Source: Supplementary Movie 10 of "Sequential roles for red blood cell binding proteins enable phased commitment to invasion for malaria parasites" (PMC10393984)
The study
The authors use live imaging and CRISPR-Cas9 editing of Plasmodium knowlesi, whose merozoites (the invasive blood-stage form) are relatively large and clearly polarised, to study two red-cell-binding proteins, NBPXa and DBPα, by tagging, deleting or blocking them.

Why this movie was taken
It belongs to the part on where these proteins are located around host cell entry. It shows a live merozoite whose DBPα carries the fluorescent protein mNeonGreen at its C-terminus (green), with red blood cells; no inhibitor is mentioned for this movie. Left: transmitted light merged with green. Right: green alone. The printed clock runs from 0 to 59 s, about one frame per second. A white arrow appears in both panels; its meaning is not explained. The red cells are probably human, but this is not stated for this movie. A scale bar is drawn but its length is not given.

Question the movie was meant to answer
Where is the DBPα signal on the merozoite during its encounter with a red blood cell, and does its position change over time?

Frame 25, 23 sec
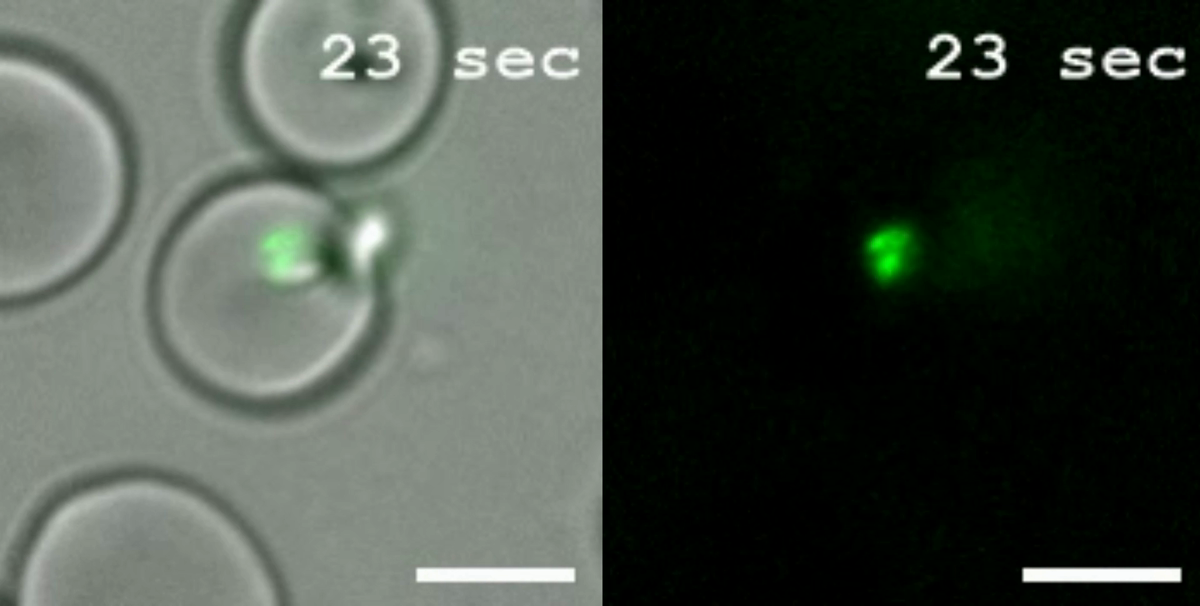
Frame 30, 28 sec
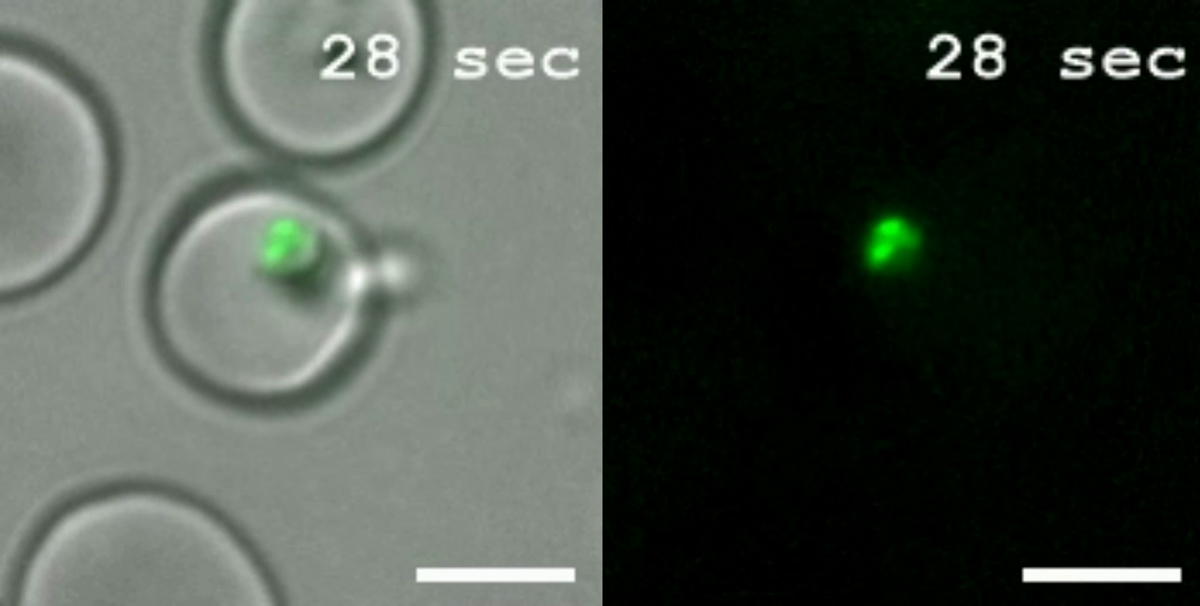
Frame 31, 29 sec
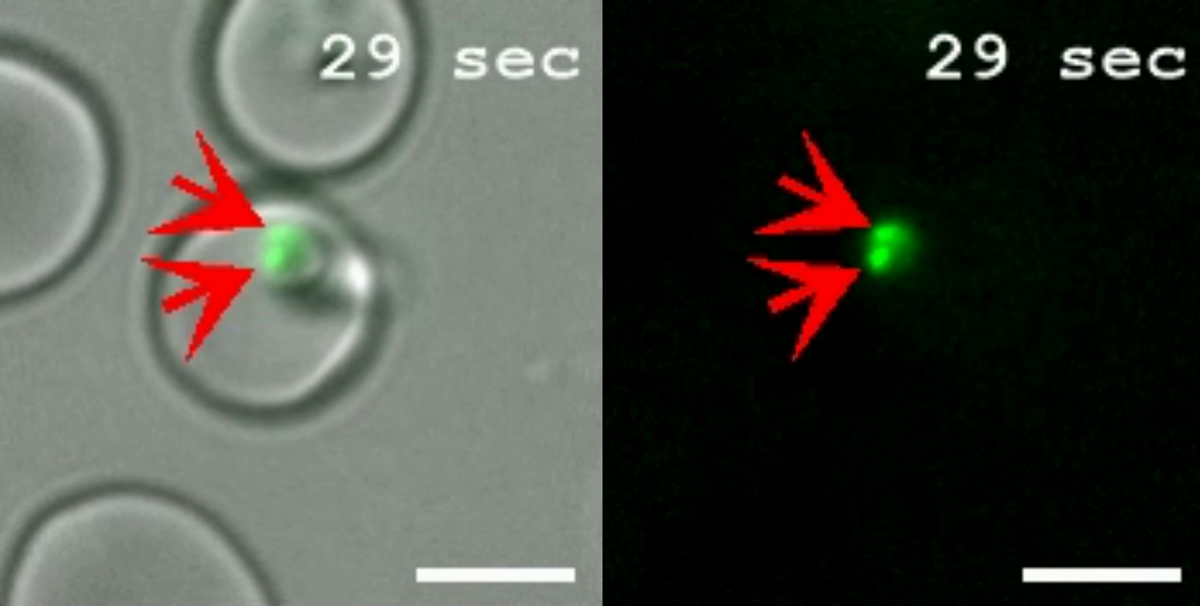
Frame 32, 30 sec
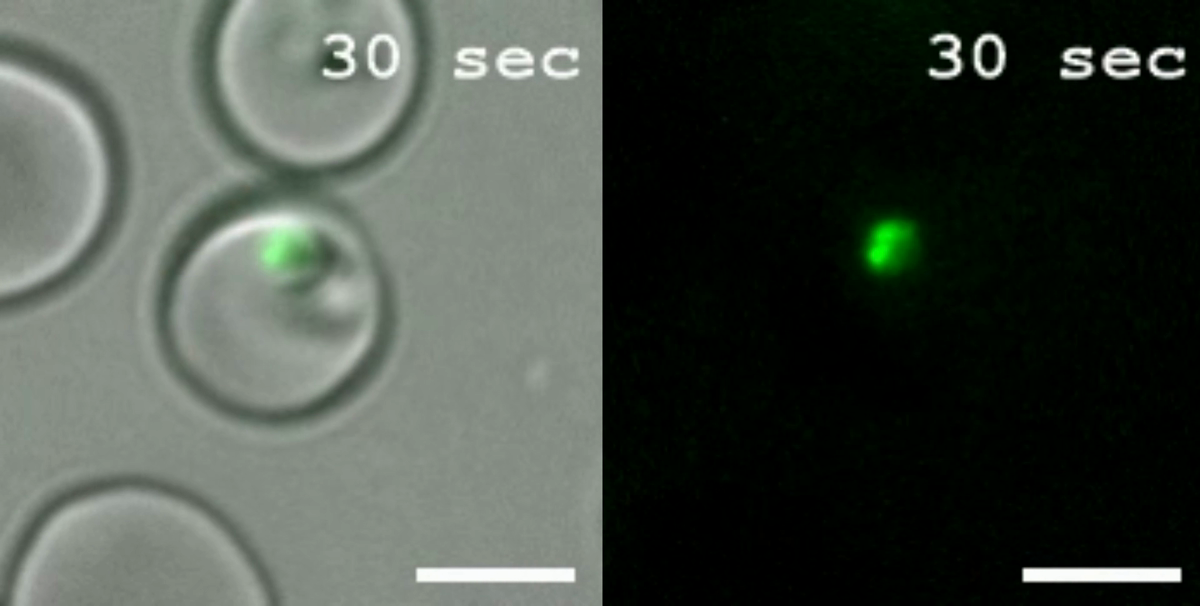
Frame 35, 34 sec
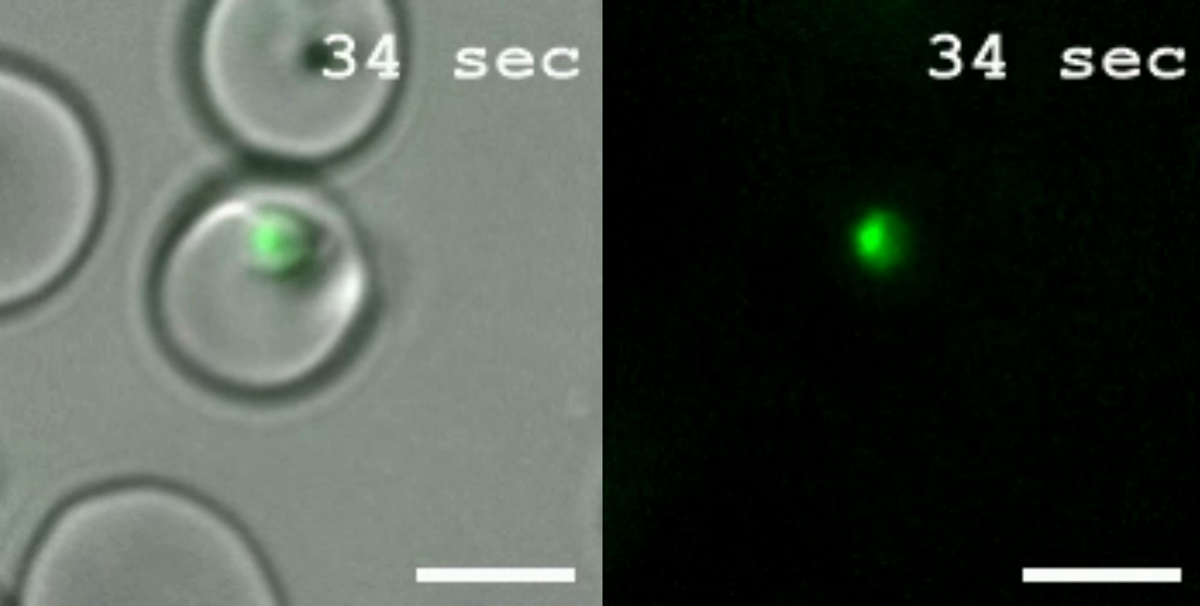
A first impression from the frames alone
DBPα repeatedly resolves into the same small set of foci with similar spacing. Seen: two foci, sometimes with a third lobe, appear at 23-30, 37, 40, 43-46, 51 and 56 s, with merged single foci in between. Where measured, spacing is about 0.6-0.8 µm, while their direction changes. The authors mark two of them at 29 s. Inference: a persistent structure is turning with the parasite. It could be discrete apical clusters or a ring whose cut sides look like dots. The three-lobed views are not explained by a simple pair. Turning inside a new vacuole is known from P. falciparum, but blur also merges foci this close.

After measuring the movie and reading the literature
Malaria parasite keeps a protein pair after entry
In the one filmed parasite, a tagged malaria binding protein shows two bright spots about 0.8 µm apart in 24 of 39 frames once inside the red cell; the authors already report this pair, and modest rocking plus focus drift can explain why it merges and splits.

What could not be tested comes first. This is one parasite in one plane, with no apical or junction marker and no second DBPα entry movie. Apical identity, ring versus clusters, and true 3D turning therefore remain open.

Plasmodium knowlesi merozoites hold the Duffy-binding ligand DBPα in apical micronemes and release it onto their surface around entry. In this movie one merozoite ends up inside a red cell while another stays outside.

The observation is real. In 24 of 39 frames after frame 23 two bright spots are resolved inside the cell, in five runs plus one marginal frame; 18 of 39 survive heavier smoothing. Taking the bar as 5 µm, fitted spacing is 0.835 ± 0.054 µm in 22 hand-selected split frames. That constancy should not be oversold: simulated pairs with the measured blur split only above 0.55-0.70 µm, so shorter projections are counted as merged. A weaker third lobe recurs. Three spots fit better than an uneven ring in 25 of 38 frames, by small margins, and frame 42 has no central hole.

Turning is only partly supported. The pair axis drifts between about 40° and 135°, and 9 of 15 merged frames are sharper than the blurriest split frame, so blur alone is not a full account. But sharpness predicts splitting well (AUC 0.86), and the bright core stays on the same side of the body in 38 of 39 frames. That argues against a full in-plane spin; rocking or rolling plus focus drift fits better.

One NBPXa-mNeonGreen parasite offers a comparison: after entry it shows one cap on an even body, with two strong peaks in 0 of 106 frames, though 11 of 106 pass a looser threshold. Tag and optics need not produce two equal foci, but this is one cell under other settings.

The source paper already reports the main point: the DBPα double dot remains at the apex from 23 s in this movie, and a fixed double dot is shown at the interface before entry. It also describes a band and stripe on free merozoites, a plausible source of the third lobe. Spinning inside the new vacuole is stated for P. falciparum.

A caution for readers: the entering parasite is blurred at about frames 14-22. The pair is first resolved once the parasite lies within the cell outline, so the movie shows the pair after entry and does not resolve the label while the junction moved.

Conclusion: confirmed in one parasite, mostly already published, with a small added detail.

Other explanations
1. Focus change alone, with a fixed pair: predicts splitting with sharpness (AUC 0.86, r = 0.65), and that is found; does not explain the axis change of up to about 90° or the overlap of 9 of 15 merged frames. About 30%, higher than I first judged.
2. Discrete clusters versus one uneven ring (a question within the best explanation): 25 versus 13 of 38 frames, small margins; frame 42 shows no hole. Undecided, about 55:45.
3. Carried-in surface band or stripe described by the authors on free merozoites: could supply the third lobe or even the pair. Not excluded, about 30% (overlaps with the best explanation, which does not depend on origin).
4. Second merozoite supplying a spot: it lies about 110 px (3.6 µm) away, outside the cell, at frames 20-22. Rejected.
5. Moving junction still travelling: the pair persists over 30 s on one side of the body; <5%, but no junction marker.

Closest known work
Nearest: PMC10393984 (source, opened): same double dot, same movie, same start time. Left as new: only the spacing, weaker third lobe and repeated merging in this one parasite.
PMC8206130 (passages opened): P. falciparum, lattice light-sheet; 'upon invasion, the parasite spins inside the vacuole'. Related behaviour; here only rocking is supported, in another species and with another label.
PMC4732298 (passages opened): P. falciparum AMA1 within the RON4 annulus during entry; a ring at the junction, but a junction marker in fixed cells.
PMC6033891 (passages opened): P. knowlesi merozoites; anti-PkDBPα blocks invasion; no DBPα localisation after entry in the passages read.
PMC4344246 (passages opened): no post-entry spin found with my search words.

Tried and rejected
First ring/spot fit returned no output; redone at half resolution. First peak list was swamped by the panel edge and clock; redone on a crop. Face-on ring at frame 42, suggested by the sharpened picture, not borne out by radial profiles. Full spinning rejected: core on one side in 38 of 39 frames. 'NBPXa never shows two peaks' narrowed: 11 of 106 at a looser threshold. Second merozoite rejected on distance. Movies 7 and 8 show free merozoites in the sheets viewed and cannot test foci after entry.

